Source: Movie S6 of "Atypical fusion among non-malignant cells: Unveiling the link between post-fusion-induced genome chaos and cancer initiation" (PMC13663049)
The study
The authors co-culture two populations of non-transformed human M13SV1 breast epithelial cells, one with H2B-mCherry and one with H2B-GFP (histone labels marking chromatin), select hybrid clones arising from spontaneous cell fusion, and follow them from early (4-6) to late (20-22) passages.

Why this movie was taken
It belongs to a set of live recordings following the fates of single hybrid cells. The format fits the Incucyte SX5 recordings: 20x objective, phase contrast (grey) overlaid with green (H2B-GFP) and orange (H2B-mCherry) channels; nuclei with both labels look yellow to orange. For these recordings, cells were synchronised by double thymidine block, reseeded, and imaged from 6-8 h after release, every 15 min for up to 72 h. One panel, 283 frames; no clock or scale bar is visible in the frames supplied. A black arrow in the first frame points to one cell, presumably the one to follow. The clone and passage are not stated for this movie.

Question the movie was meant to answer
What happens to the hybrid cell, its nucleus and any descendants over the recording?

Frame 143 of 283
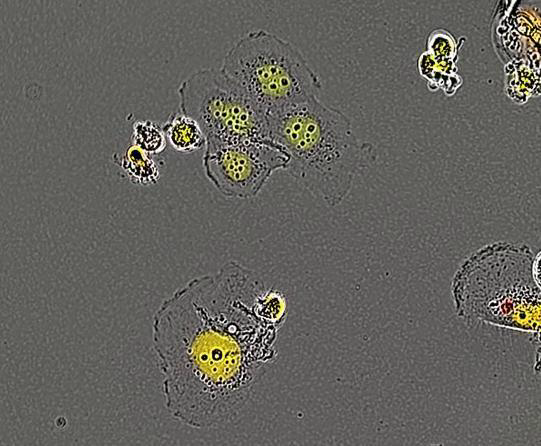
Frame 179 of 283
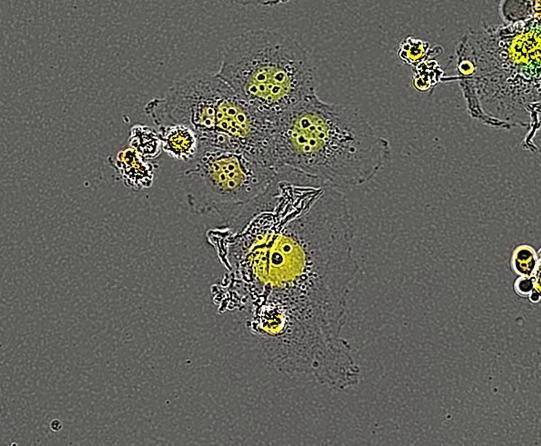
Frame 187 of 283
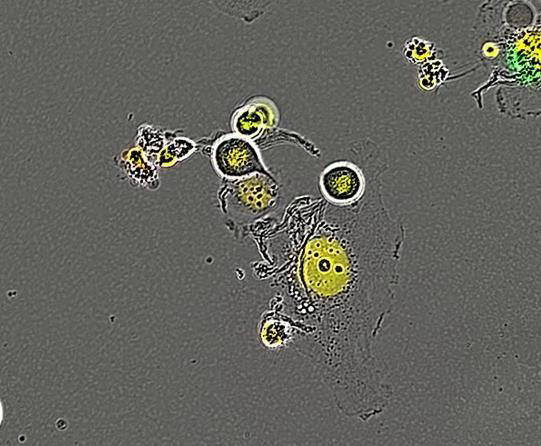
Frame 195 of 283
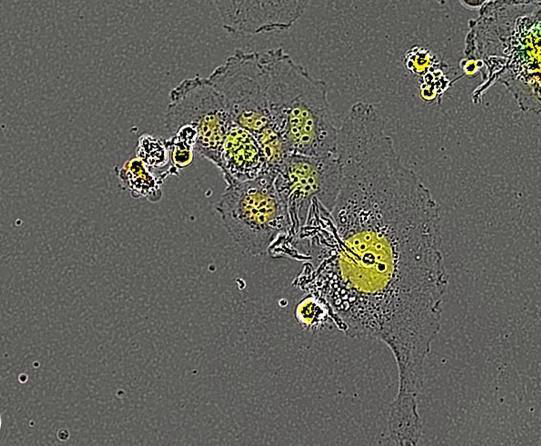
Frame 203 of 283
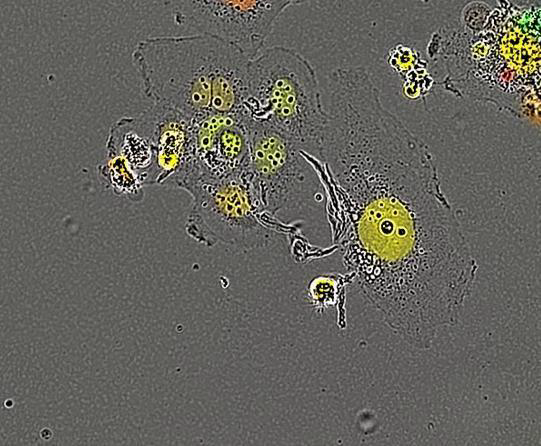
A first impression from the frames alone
H2B label ratio shifts during interphase, and the shift is shared by sisters. The four island nuclei match at about frame 137 and still look GFP-leaning at frames 143-145. By frames 177-179, with no division in between, both daughters of one mother lean toward H2B-mCherry and both cousins do not. Independent random silencing would not be expected to split the cells along sister lines. Inference: the event probably occurred in or before the shared mother, for example loss or silencing of the GFP-bearing locus, and became visible as stable old H2B was diluted by new synthesis. That would make the ratio a delayed readout of a genome or expression change one generation earlier. Unequal segregation at the last division alone would more naturally separate the two sisters.

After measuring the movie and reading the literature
Sister hybrid cells shift histone colour together
In one filmed family, two sister hybrid cells added less green than red tagged histone while their two cousins added both about equally, and most of the difference lasted into their offspring; the cause was not tested, but inherited fluctuation of an inserted gene has already been filmed in another two-colour human cell line.

What cannot be settled first: there are no raw channels, transcripts or copy-number data, so the cause of the colour shift is untested. What follows rests on one family of four nuclei, plus two sister pairs in another movie.

The hybrid nuclei carry two histone labels from two parental lines. The first reader saw both daughters of one vacuolated mother turn toward mCherry in interphase while their cousins did not. That is present: 2 of 2 daughters shift, 0 of 2 cousins. The mothers had the same ratio before dividing (1.03, 1.02). From frame 137 to 179 the left pair rises from 0.91 and 0.95 to 1.01 and 1.13; the cousins end at 0.89 and 0.86. Local background is matched. mCherry grows about 1.7-fold in both left cells, GFP only 1.57- and 1.43-fold; in the cousins the two grow about equally. The left pair adds GFP-histone more slowly.

The sister claim is weaker than stated. The lower left cell was already ahead at the start, the upper one ends as far from its sister as from a cousin (0.12 each), and sisters would pair by chance in one case of three. What supports inheritance is persistence: at frames 197-217 the left clade reads 1.07-1.17 and the cousins' daughters 0.79-0.89. But the left clade then fans out, from about 1.0 to 1.67, and one daughter drifts back.

Such drift is ordinary here. One interphase earlier the same family moved the other way, from about 1.2-1.4 to 1.0. In S7, 2 of 2 sister pairs stay matched within the pair while the pairs differ (about 1.9 and 1.25 at frame 188), although there the mothers had separated before dividing and neither pair is flat. In S9 two neighbours drift toward GFP and partly reverse. One green S7 cell does not drift.

A single fixed locus loss predicts one new ratio in all left descendants, which is not seen; it remains possible for the 1.6 branch. Shared stress beside debris and slow cycling of the lower cell is not excluded. The best reading, about 65%, is slow heritable fluctuation or partial silencing of the GFP transgene.

The source-paper text, legends and Figure S1 read do not report it; the main Fig. 3 image was not available. PMC4274012 already describes one of two reporters falling simultaneously in both daughters of a normal-looking mother, attributed to silencing plus dilution, and PMC6418128 gives general sister and family memory. Only the setting is new. Practical point: in these recordings the colour ratio alone should not be read as transgene copy number.

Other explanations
1. Loss of a GFP-bearing chromosome or locus copy in the mother's lineage, about 15%. Not tested (no copy number). For: the paper reports segregation errors in these hybrids; two UL granddaughters reach and stay near 1.6. Against: one fixed loss should drive all left descendants to one new ratio, but they spread 1.0-1.67 and one drifts back.
2. Shared physiology or surroundings (vacuolated mother, nearby dying cells, slow cycle) lowering GFP synthesis, about 14%. For: the left pair touches debris; LL has a long cycle (about 119 to 216) and the larger shift; the lower LL daughter drifts back after leaving. Against: UL cycles about as fast as the cousins yet shifts; the departing daughter kept a high ratio for roughly 12 frames first.
3. Optical, bleaching, focus or display artefact, about 6%. Against: cousins in the same frames are flat, local background matches, correlation of ratio with phase-artefact fraction is weak in UL and LL (0.27, 0.19; it is higher, 0.32 and 0.49, in the flat cousins). Raw data needed.
4. Unequal partition of old H2B at division: may explain LL's small early offset; not the later rise, which happens within interphase in both sisters.

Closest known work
PMC4274012 (passages opened) is nearest: human cell clones with two independently integrated CMV reporters (CFP, YFP), filmed for 3-4 cycles. Same: lineages share a colour ratio, and rarely (1-2%) one reporter falls simultaneously in both daughters of a normal-looking mother; the authors presume silencing in the mother, read out late by dilution. This is essentially the first reader's explanation. Differs: those are not histone fusions in fusion-derived hybrids, and the decline there was continuous. Left as new: only the setting (H2B labels in a fusion hybrid) and the partial, sometimes reversing form.
PMC6418128 (passages opened): sister mouse ES cells have correlated transcriptional activity, and mother means pass to daughters, giving differences between families. Short-lived luciferase, no two-colour ratio.
PMC3635915 and PMC4660779 (search abstracts only): slow, integration-site-dependent reporter fluctuation in chicken clones.
PMC13663049 (opened): source paper; not reported in what I read.

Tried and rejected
Thresholded tracking merged nuclei after about frame 190; replaced by watershed and eroded cores. Swapped upper-LL-daughter track discarded. Debris glow tested with rings around nuclei and found equal. Whole-field cause rejected because the cousins are flat. The idea that such drift is special to the left clade rejected: the family fell from about 1.2-1.4 to about 1.0 one interphase earlier, and S7 and S9 drift more. Orange nuclei at the top enter from outside the frame and were not counted.

